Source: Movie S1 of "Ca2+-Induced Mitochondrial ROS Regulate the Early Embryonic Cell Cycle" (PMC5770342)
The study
The authors use Xenopus laevis eggs, oocytes and embryos carrying a genetically encoded hydrogen peroxide sensor, HyPer, to examine reactive oxygen species (ROS) around fertilization and in early development.

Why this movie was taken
It is part of the basic description of the HyPer signal. The sample comes from a transgenic line in which HyPer is supplied maternally in the egg. It is a time-lapse covering fertilization to the blastula stages. Three panels show the same sample: left, excitation 490/20 nm (label YFP490); middle, excitation 402/15 nm (label CFP402), both grey and collected at 525/36 nm; right, the ratio of the two calculated in ImageJ, in false colour. A colour bar runs from 0 (black/blue, low) to 8 (white, high). A higher ratio reports more hydrogen peroxide, but HyPer is also sensitive to pH. Labels and colour bar are not visible in every frame, and framing differs between the first and last frames. Frame interval and spatial scale are not stated, and no clock is visible in the two frames seen.

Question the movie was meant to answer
Does the HyPer ratio change over this period, and if so when, where and for how long?

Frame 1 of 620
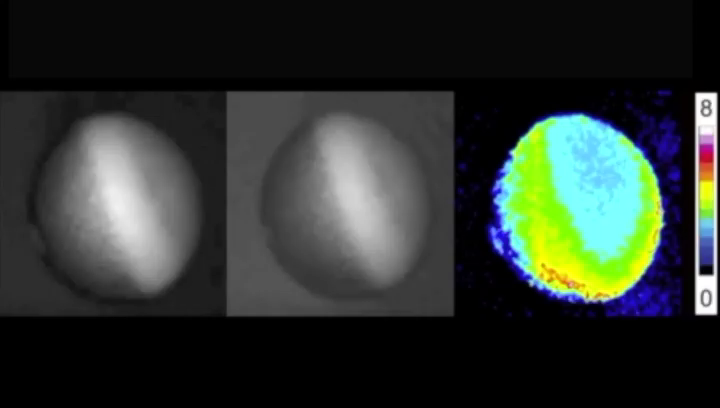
The system is a single Xenopus egg, loaded by its mother with HyPer protein as well as yolk, mRNAs and mitochondria. Hydrogen peroxide oxidises two cysteines in HyPer's OxyR domain, forming a disulfide that favours excitation near 490 nm over 402 nm, so the ratio rises; alkaline pH raises it too. In Xenopus generally, sperm entry in the pigmented animal half triggers a calcium wave, cortical granule release and cytoplasmic alkalinisation. The first cleavage follows about 90 minutes later, then rapid, nearly synchronous divisions build the blastula. The experiment asks whether the redox state changes with these steps.

The egg is now one undivided cell, with no furrow, and its ratio is low to intermediate over the broad central region. It seems to lie on its side: the darker, mottled half is probably the pigmented animal hemisphere, and the bright stripe in both excitation channels probably marks the equatorial region. Fertilized eggs normally turn animal pole up once the envelope lifts, so this tilt suggests an egg not yet activated, or only just, though one frame cannot settle it. The higher ratio toward the darker side and margin may reflect pigment, curvature or weak signal rather than a real peroxide gradient.

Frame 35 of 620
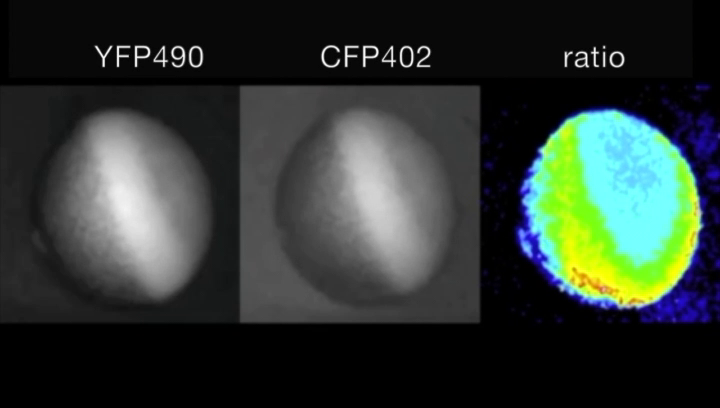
The egg has not visibly changed: it remains one undivided cell, tilted the same way, with no furrow, no shift of pigment and no rise in HyPer ratio. Its apparent enlargement is a change of framing, not swelling. Even the fine speckle of the ratio, inside the egg and in the empty background, repeats exactly, so this is probably one exposure held on screen while the movie opens, with little or no biological time passing.

The interval therefore cannot be read as a stable resting peroxide level, or as evidence that fertilization has yet to act. It gives a single starting value: low to intermediate ratio over the probable equatorial and vegetal side, higher toward the probable animal side and the margin. The useful test comes when the egg truly advances: a redox or pH response should change the ratio itself, whereas rotation would move the existing pattern with the pigment.

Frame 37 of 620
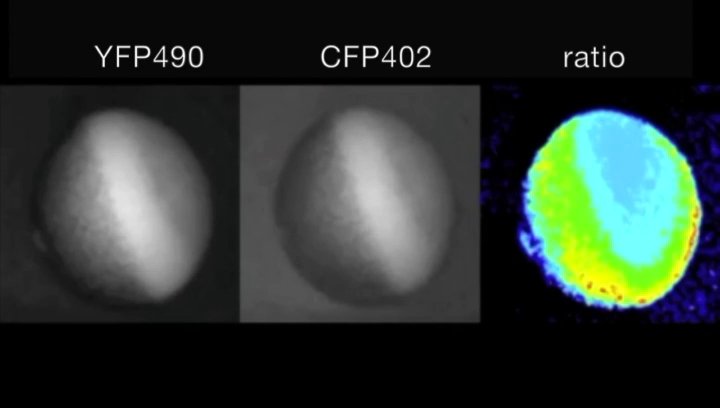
The egg has moved on to a new exposure but still shows no fertilization response: it remains one undivided cell, tilted as before, with no furrow, and the bright stripe of the probable equatorial region has not moved. Rotation therefore cannot explain the change in HyPer. The ratio falls slightly over the broad central low-ratio zone, and the highest patches toward the probable animal side shrink, while parts of the margin rise or hold steady.

A peroxide burst or cytoplasmic alkalinisation should raise the ratio, so neither is evident here. A small fall could mean that the cell's thioredoxin and glutaredoxin systems are reducing HyPer, or that its cytoplasm has become slightly more acidic. However, the mixed direction, and a simultaneous change in the empty background, make measurement noise at least as likely, especially since stepped colours exaggerate small differences. The fall needs to continue in later exposures before it counts as a redox change.

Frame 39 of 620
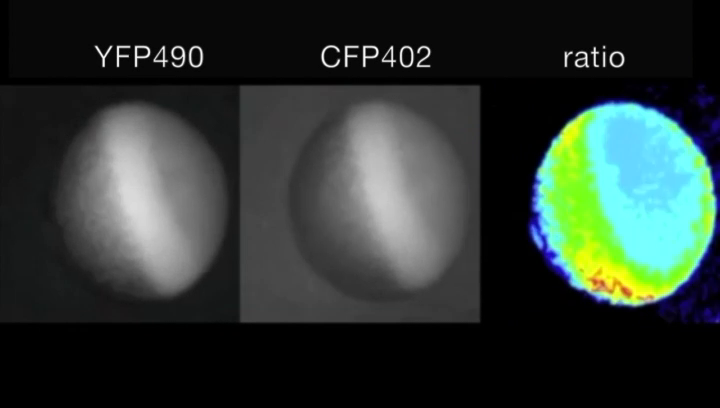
The egg is now moving as a whole, but it still shows no clear response to fertilization. It shifts sideways and becomes slightly rounder in outline, carrying the bright equatorial stripe with it. The probable animal half stays to one side, so the egg has not righted itself, and no furrow forms. The patches around the egg change or vanish in the same step and the background drops in both excitation channels, so the dish or its medium was probably disturbed. Adding sperm would do this, but nothing in the movie shows it, and a slackened envelope is not needed to explain the shift.

HyPer shows no egg-wide rise. The low-ratio zone spreads toward the probable vegetal margin, where the earlier high rim fades, while a high patch near the lower edge grows. These opposite changes on different sides of a moving egg fit altered curvature, background or slight misalignment between excitations better than local peroxide production. The lowest zone becomes patchier without clearly deepening, so the earlier fall is still not an established redox or pH change.

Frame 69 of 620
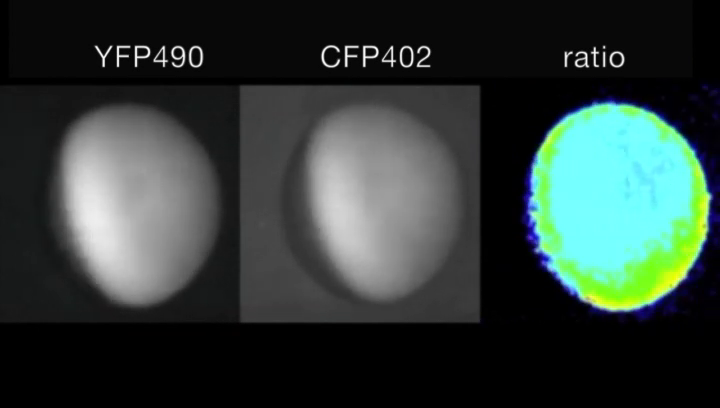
The egg has now rotated, probably because fertilization has freed it to right itself. It stays nearly still for most of the interval, then turns late and quickly. The bright equatorial band swings to one margin, the mottled, probably animal half almost disappears from view, and the smooth, probably vegetal half faces the objective. In Xenopus, cortical granule release lifts the envelope and lets gravity bring the dense, yolky vegetal half down. If the view is from below, which is not stated, this is that rotation and good indirect evidence of activation.

HyPer changes in two ways. The high ratio on the animal side leaves with the pigmented surface, as expected if it belonged to that surface. The lowest zone, which only fluctuated before, now nearly disappears as the vegetal face moves up about one colour step. That could be an early peroxide or alkaline pH response, but the turn also changes surface and optical path, so later exposures in this orientation must decide. No furrow has formed.

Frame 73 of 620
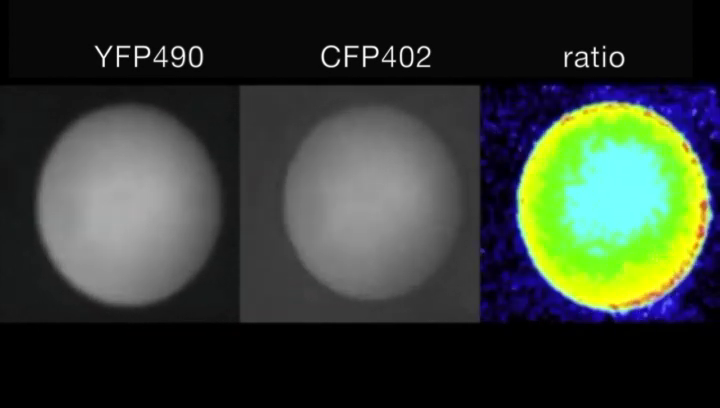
The egg completes its righting turn: the last dark crescent of the probable animal half and the bright equatorial band leave view in one quick final step. A round, evenly lit, probably vegetal face remains. Settling into a stable position fits gravity acting on dense yolk inside a lifted envelope. In Xenopus this gravitational rotation depends on the fertilization calcium rise (PMC4227238), so it strengthens the case for activation. No furrow has formed.

The HyPer ratio rises across the face as the turn ends, and most steeply in the last step. Its intermediate zone shrinks to a central patch, while higher values spread inward around the whole margin. Peroxide or alkalinisation near the cortex, where activation triggers exocytosis, could do this. However, the empty background rises too, and background errors weigh most at the dim margin, so part of the ring is probably not redox or pH. The high rim on this unpigmented face also weakens my earlier link between high ratio and pigmented surface. With the turn complete, any further rise would be more convincing.

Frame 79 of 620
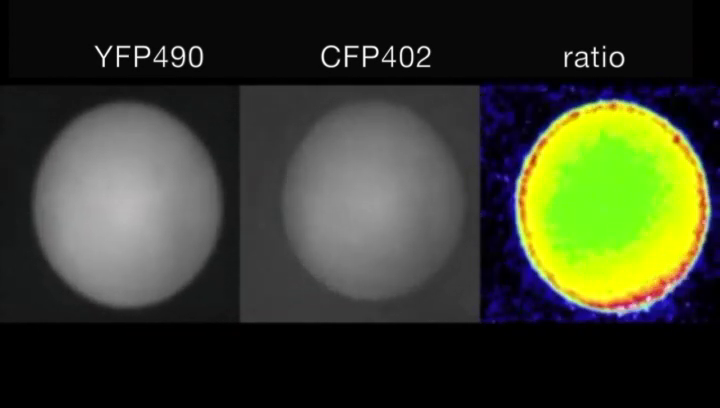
The egg now shows its first convincing HyPer response, a steady rise across the whole visible vegetal face while the cell stays still and undivided. The intermediate-ratio patch at its centre shrinks, breaks into islands and disappears, and the higher zone advances inward from all sides. Rotation cannot explain this, and because the empty background falls as the egg rises, the shared offset I suspected last time no longer explains it well.

A progressive change throughout the face suggests the cytoplasm is becoming more oxidised, more alkaline, or both. Activation could do either: in Xenopus, cytoplasmic pH rises within minutes of fertilization, and calcium taken up by mitochondria may stimulate respiration and peroxide production. HyPer alone cannot separate them; a pH-only control would. The rim also strengthens, most along one side, but it was already highest and its dim edge is least reliable, so a cortical source or a travelling wave is not shown.

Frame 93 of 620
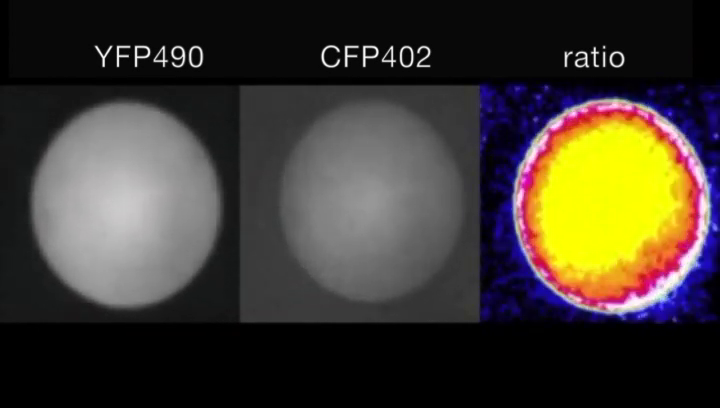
The egg's HyPer response is building into a sustained shift of the whole visible cytoplasm towards a more oxidised or more alkaline state. The ratio climbs fastest early in this interval, then more slowly. The last lower-ratio patch, at the centre of the still, undivided vegetal face, shrinks and vanishes, and no part of the face falls back.

The 402 nm signal dims while the 490 nm signal holds or brightens slightly. This is expected if HyPer molecules are switching state, and argues against extra sensor protein or a change in optical path. Mitochondria stimulated by fertilization calcium are a plausible peroxide source, but alkalinisation could produce the same exchange.

The high rim widens, especially along the side that was already highest. That side is dimmest at 402 nm, and the background rises slightly again, so dividing by a weak signal could exaggerate it. With the rim now at the top of the scale, the centre is the safer place to follow any further rise.

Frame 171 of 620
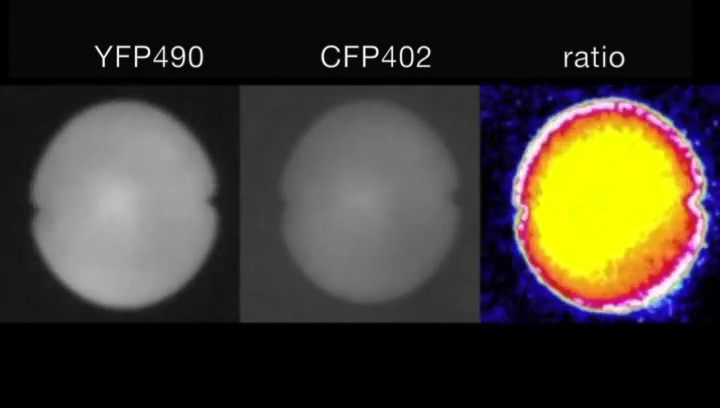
The egg now enters first cleavage, confirming that it was fertilized and not merely activated. It stays smooth for nearly the whole interval, then two opposite notches appear late, one slightly before the other. In Xenopus, RhoA and the spindle's microtubule asters direct an actomyosin furrow that starts at the animal pole and spreads vegetally. Seeing its two ends at the margin while the vegetal centre remains uncut fits that order and our probable vegetal view. It also suggests that most of the roughly 85 minutes to first cleavage (PMC3921120) has passed.

HyPer's earlier rise has become a plateau, so the shift outlasts a brief activation burst, and on it the whole visible face makes one clear swing. The ratio creeps up until about two-thirds of the way through, then falls before any notch appears, by roughly a fifth of the earlier rise, and starts to recover as the notches deepen. The higher-ratio zone shrinks from about 40 to 25 per cent of the face, far beyond frame-to-frame flicker and without a matching background trend. This probably reflects a mitotic change in peroxide or pH, though one swing needs repeating. The high rim merely bends into the notches, giving no evidence of a furrow-specific source.

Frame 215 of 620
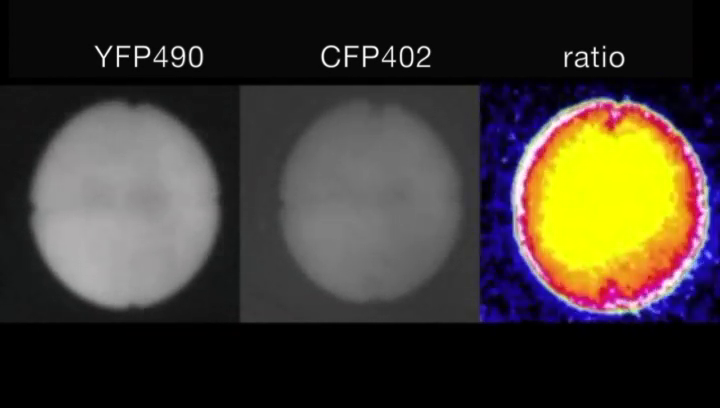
The embryo completes first cleavage across the vegetal face and begins the second. The first furrow's two ends advance inward and meet near the centre, dividing it into two blastomeres. Late on, new notches open at right angles, heading for four cells, the standard orthogonal second cleavage.

HyPer now repeats its modest swing on top of the plateau. The higher-ratio zone expands inward while the first furrow crosses, retreats almost to the margin as the second set of notches appears, then begins to spread again. That makes cell-cycle coupling more likely, perhaps through rhythmic mitochondrial respiration. Frog embryos also show small cytoplasmic pH cycles, and the background rises somewhat near the peak, so peroxide is not proven.

I earlier saw no furrow-specific signal; the first furrow now shows a thin, transient line of higher ratio. New membrane or local peroxide could cause it, but so could the groove's optics. It fades from the ratio while still visible at 490 nm, so furrow shape alone may not explain it.

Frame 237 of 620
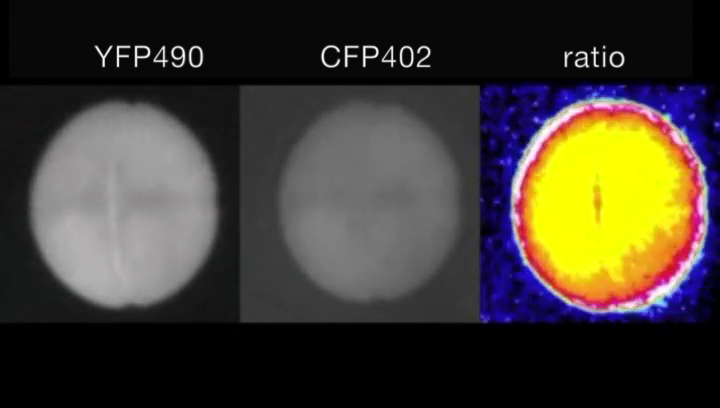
The embryo completes second cleavage across the probable vegetal face, making four blastomeres. The furrow's two ends, already notched, lengthen inward at right angles to the first furrow and join near the centre. Its marginal notches then shallow and the outline rounds, probably as cortical tension relaxes and the daughters press together.

HyPer's furrow signal now repeats, and its order is informative. The raised ratio follows each advancing end, then fades from the older marginal parts first, leaving only a short central segment where the ends met last. The new furrow is bright at 490 nm with almost no matching line at 402 nm, while the first furrow no longer has a raised ratio. Local peroxide or pH change near newly inserted membrane would fit; wavelength-dependent groove optics remain possible.

The face-wide plateau persists and completes another swing. Its higher-ratio zone spreads as the furrow ends advance and has retreated by the time they join, reaching its low about 32 frames after the previous one. As in first cleavage, the rise comes soon after the notches and the fall before the next division, which supports a cycle-linked change rather than random drift.

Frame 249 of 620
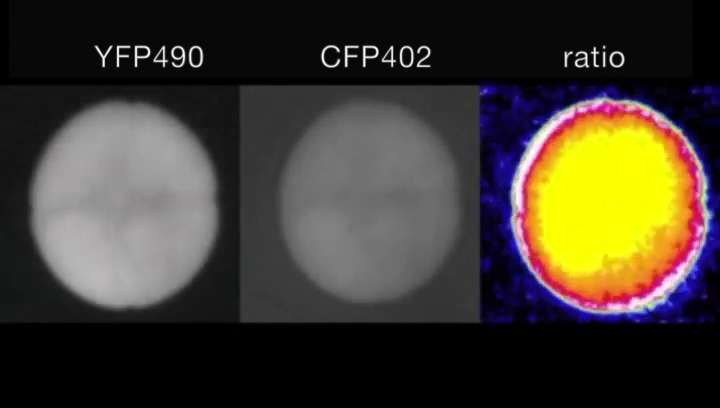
The four-cell embryo finishes sealing its second furrow, probably as adhesion draws the new blastomere walls together and new membrane insertion at the groove declines. The furrow's raised HyPer ratio shrinks steadily to a point at the vegetal centre, where the ends met last, and then disappears. The bright 490 nm line fades soon afterward, leaving faint, dark cell boundaries. Because both signals are lost as the groove closes, earlier ratio loss may simply mean that it fell below a colour step, which weakens my argument that groove optics cannot explain it.

Across the rest of the vegetal face, the plateau holds and the higher-ratio zone spreads inward again, while the background does not rise with it. This is the third such rise, and it comes at about the same spacing as the earlier ones. No new furrow appears on this face. In Xenopus, third cleavage is usually equatorial, displaced toward the animal pole, so a hidden third division would explain both. A face-wide rise with no furrow in view also cannot be produced by furrow shape, so a cycle-linked change in peroxide or pH becomes more likely.

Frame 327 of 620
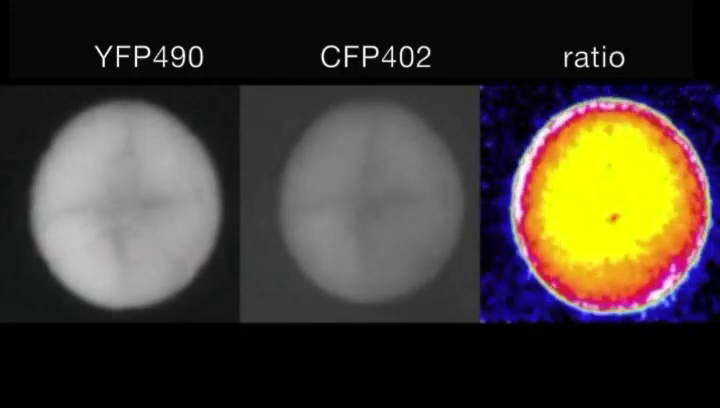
The embryo makes a new round of vertical cuts, dividing the four visible vegetal blastomeres into about eight. Notches open almost together, one per blastomere between the older furrows. They lengthen inward, and neighbouring furrows curve to meet near an older boundary, leaving only a small remnant of raised ratio near the vegetal centre. This is probably fourth cleavage: in Xenopus, third is equatorial and would be hidden here, and the notches come about 68 frames after the second set, close to two of the embryo's HyPer swings.

HyPer's furrow signal again follows the advancing ends and fades behind them. The older boundaries, dark at both wavelengths, show no raised ratio, so darkness alone does not create it. New membrane, with local peroxide or pH change, remains plausible, as does the optics of an open groove.

On the maintained plateau, the higher-ratio zone now swings regularly. It peaks early with no new furrow in view, is lowest just before the notches, peaks again as they deepen, dips, then rises once more. Peaks and lows are each about 35 frames apart, matching the division spacing, and the background does not follow them. This makes cell-cycle coupling convincing for this embryo, though it does not single out peroxide.

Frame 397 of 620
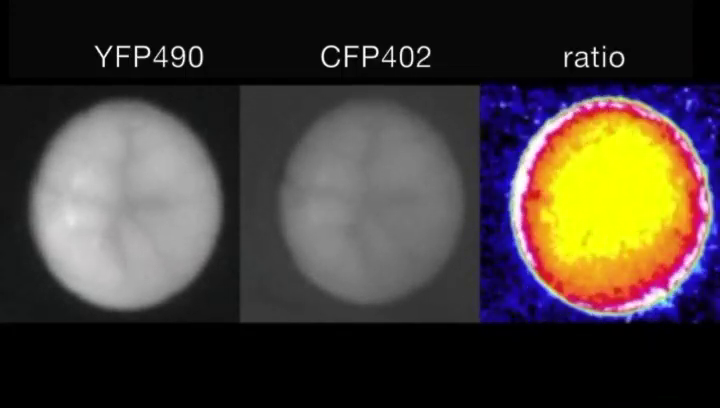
The embryo is subdividing its vegetal cells further, moving from about eight visible blastomeres towards a morula-like stage. The last raised-ratio point near the vegetal centre closes early. The margin then becomes scalloped, and later extra boundaries divide one flank into smaller, bulging cells and run obliquely across the lower face. Some may be fourth-cleavage walls becoming clearer, but the smaller cells suggest at least one more round. The new cuts appear unevenly, as expected if heavy yolk slows vegetal furrows, and leave only faint, brief ratio lines.

HyPer keeps its plateau and completes two more swings at the earlier spacing of about 35 frames. The higher-ratio zone spreads inward as the margin scallops, retreats as the new boundaries emerge, then spreads again. The embryo's clock therefore probably ran through two cycles here, although the vegetal face shows the divisions unevenly and partly hidden. Peroxide and pH remain equally possible carriers of the rhythm. Bright spots on the bulging cells show at 490 nm, more weakly at 402 nm, without a matching ratio rise, so cell curvature explains them better than local oxidation. The adjacent rim's widening may likewise be partly shape.

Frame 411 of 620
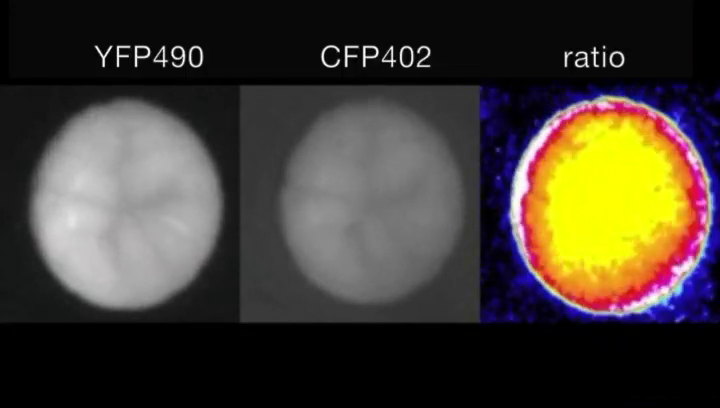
The embryo continues its uneven vegetal cleavage, now probably cutting a large blastomere on the flank opposite the smaller, bulging cells. A short line, bright at 490 nm, emerges there between two older boundaries and sharpens late, while the neighbouring walls bend and become clearer. Such lagging cuts fit the idea that dense yolk slows vegetal furrows and loosens synchrony, though the cell has not visibly finished dividing.

Unlike the earlier furrows, this one shows no matching line of raised HyPer ratio, and a small raised spot at an older marginal boundary on the opposite flank fades. The line also brightens at 402 nm, about half as much as at 490 nm, just as the bulging cells do, whereas earlier furrows barely showed at 402 nm. Surface relief therefore explains this line well, and the furrow signal is not constant: it may need a wider or deeper groove, or more new membrane.

The higher-ratio zone retreats slightly toward the margin, most clearly along the lower face. A slight fall in peroxide or pH would explain it, but it is much smaller than the earlier swings and the background falls too, so part may be measurement noise.

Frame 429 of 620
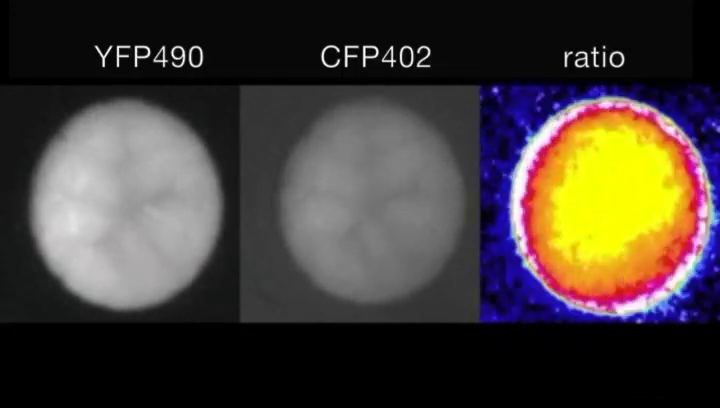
The embryo brings its lagging vegetal cut close to completion, probably separating the large flank blastomere into two cells. The furrow's bright 490 nm line sharpens first. It then moves toward the vegetal centre and shortens, leaving only a faint remnant. That is the order expected if the daughter cells adhere behind an advancing furrow and close the groove. The older boundaries soften and the bulging cells on the opposite flank look smoother, probably because cortical tension relaxes and neighbours press together between divisions.

Even at its sharpest, this furrow has no line of raised HyPer ratio, so a visible groove does not by itself produce that signal.

The higher-ratio zone stops retreating. After some fluctuation it spreads inward around most of the face, most clearly at the end. This resembles the earlier swings and could reflect slightly higher peroxide or pH, but the last step is small and the background flickers, so it needs to continue. The plateau established soon after activation is still in place.

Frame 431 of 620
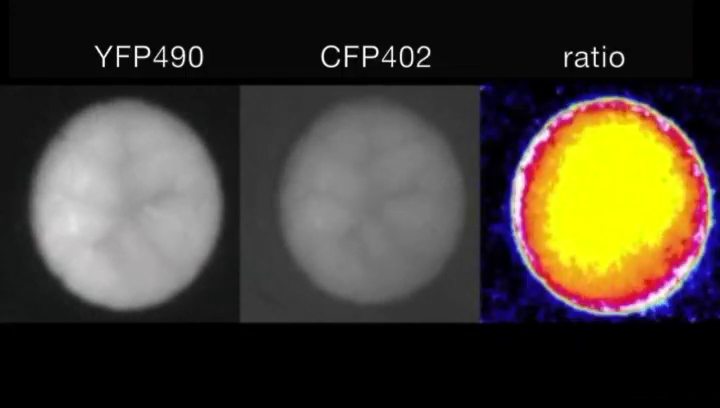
The embryo does not visibly divide or change shape over this very short step. The same vegetal blastomeres keep their boundaries, which look at most slightly crisper, and no new furrow or marginal notch opens.

The last inward spread of HyPer's higher-ratio zone does not continue, so I withdraw it as a likely start of another cycle-linked rise. The ratio drops slightly all round: the central plateau zone widens toward the margin, most clearly along the flank of bulging cells and the upper face, and the very high rim thins and breaks into patches. Antioxidant reduction of HyPer or mild acidification could lower it, but the empty background falls in the same step, and a shared offset would hit the dim margin hardest, as seen here. This single reversal is therefore more likely measurement flicker than cell physiology, and the rim's height is a poor guide to cortical peroxide. The centre stays at its post-activation plateau.

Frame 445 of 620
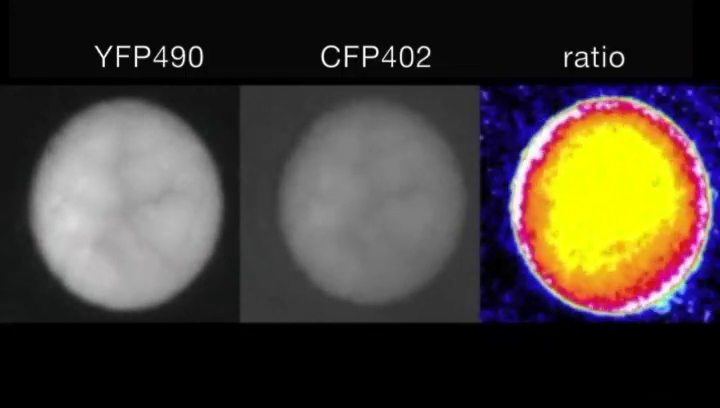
The embryo appears to be between vegetal cuts, with the newest blastomeres settling against one another. The last remnant of the lagging furrow's bright 490 nm line fades near the vegetal centre, completing the closure that began earlier. The dark boundaries there soften gradually, and the bulging cells on the opposite flank look flatter, while one wavy boundary on the far flank stays distinct. Adhesion drawing neighbouring walls together, with lower cortical tension, would probably do this. No new furrow or marginal notch opens.

HyPer shows no lasting change. The higher-ratio zone creeps inward along the upper face midway, then partly gives way, and the high rim thickens and thins in patches without a consistent direction. This is about the size of the frame-to-frame flicker, so I would not read a new peroxide or pH swing into it. It also means the drop in the last step did not continue. The centre keeps its post-activation plateau, now well into cleavage.

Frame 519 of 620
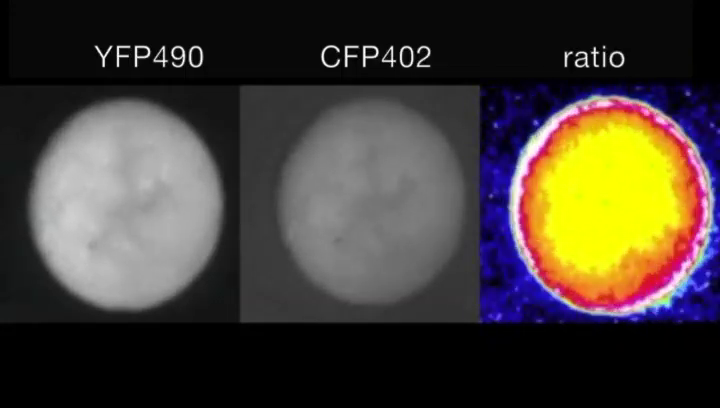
The embryo keeps cleaving its yolky vegetal cells unevenly, and its visible cells are now small enough that it is probably entering the early blastula stage. The old bulging cells on one flank flatten first, while oblique boundaries sharpen across the lower face and then soften. A small dark pit then persists beside them, probably where several cells meet. Later, small bright bulges and a dark, ragged recess appear between the vegetal centre and the opposite flank. Cells rounding up to divide beside deepening junctions would look like this, although no single cut can be followed to completion.

These features appear at 490 nm and more weakly at 402 nm, with no matching ratio line or spot, so they reflect cell relief rather than local oxidation.

HyPer keeps its plateau, and only faint swings remain on it. After smoothing, the higher-ratio zone has lows about 44 frames apart and one peak between them, near the earlier spacing but only about a third as large and close to flicker. This does not show that the cell-cycle link is lost. Loosening synchrony between cells would flatten a face-wide average in the same way, even if each cell still cycled.

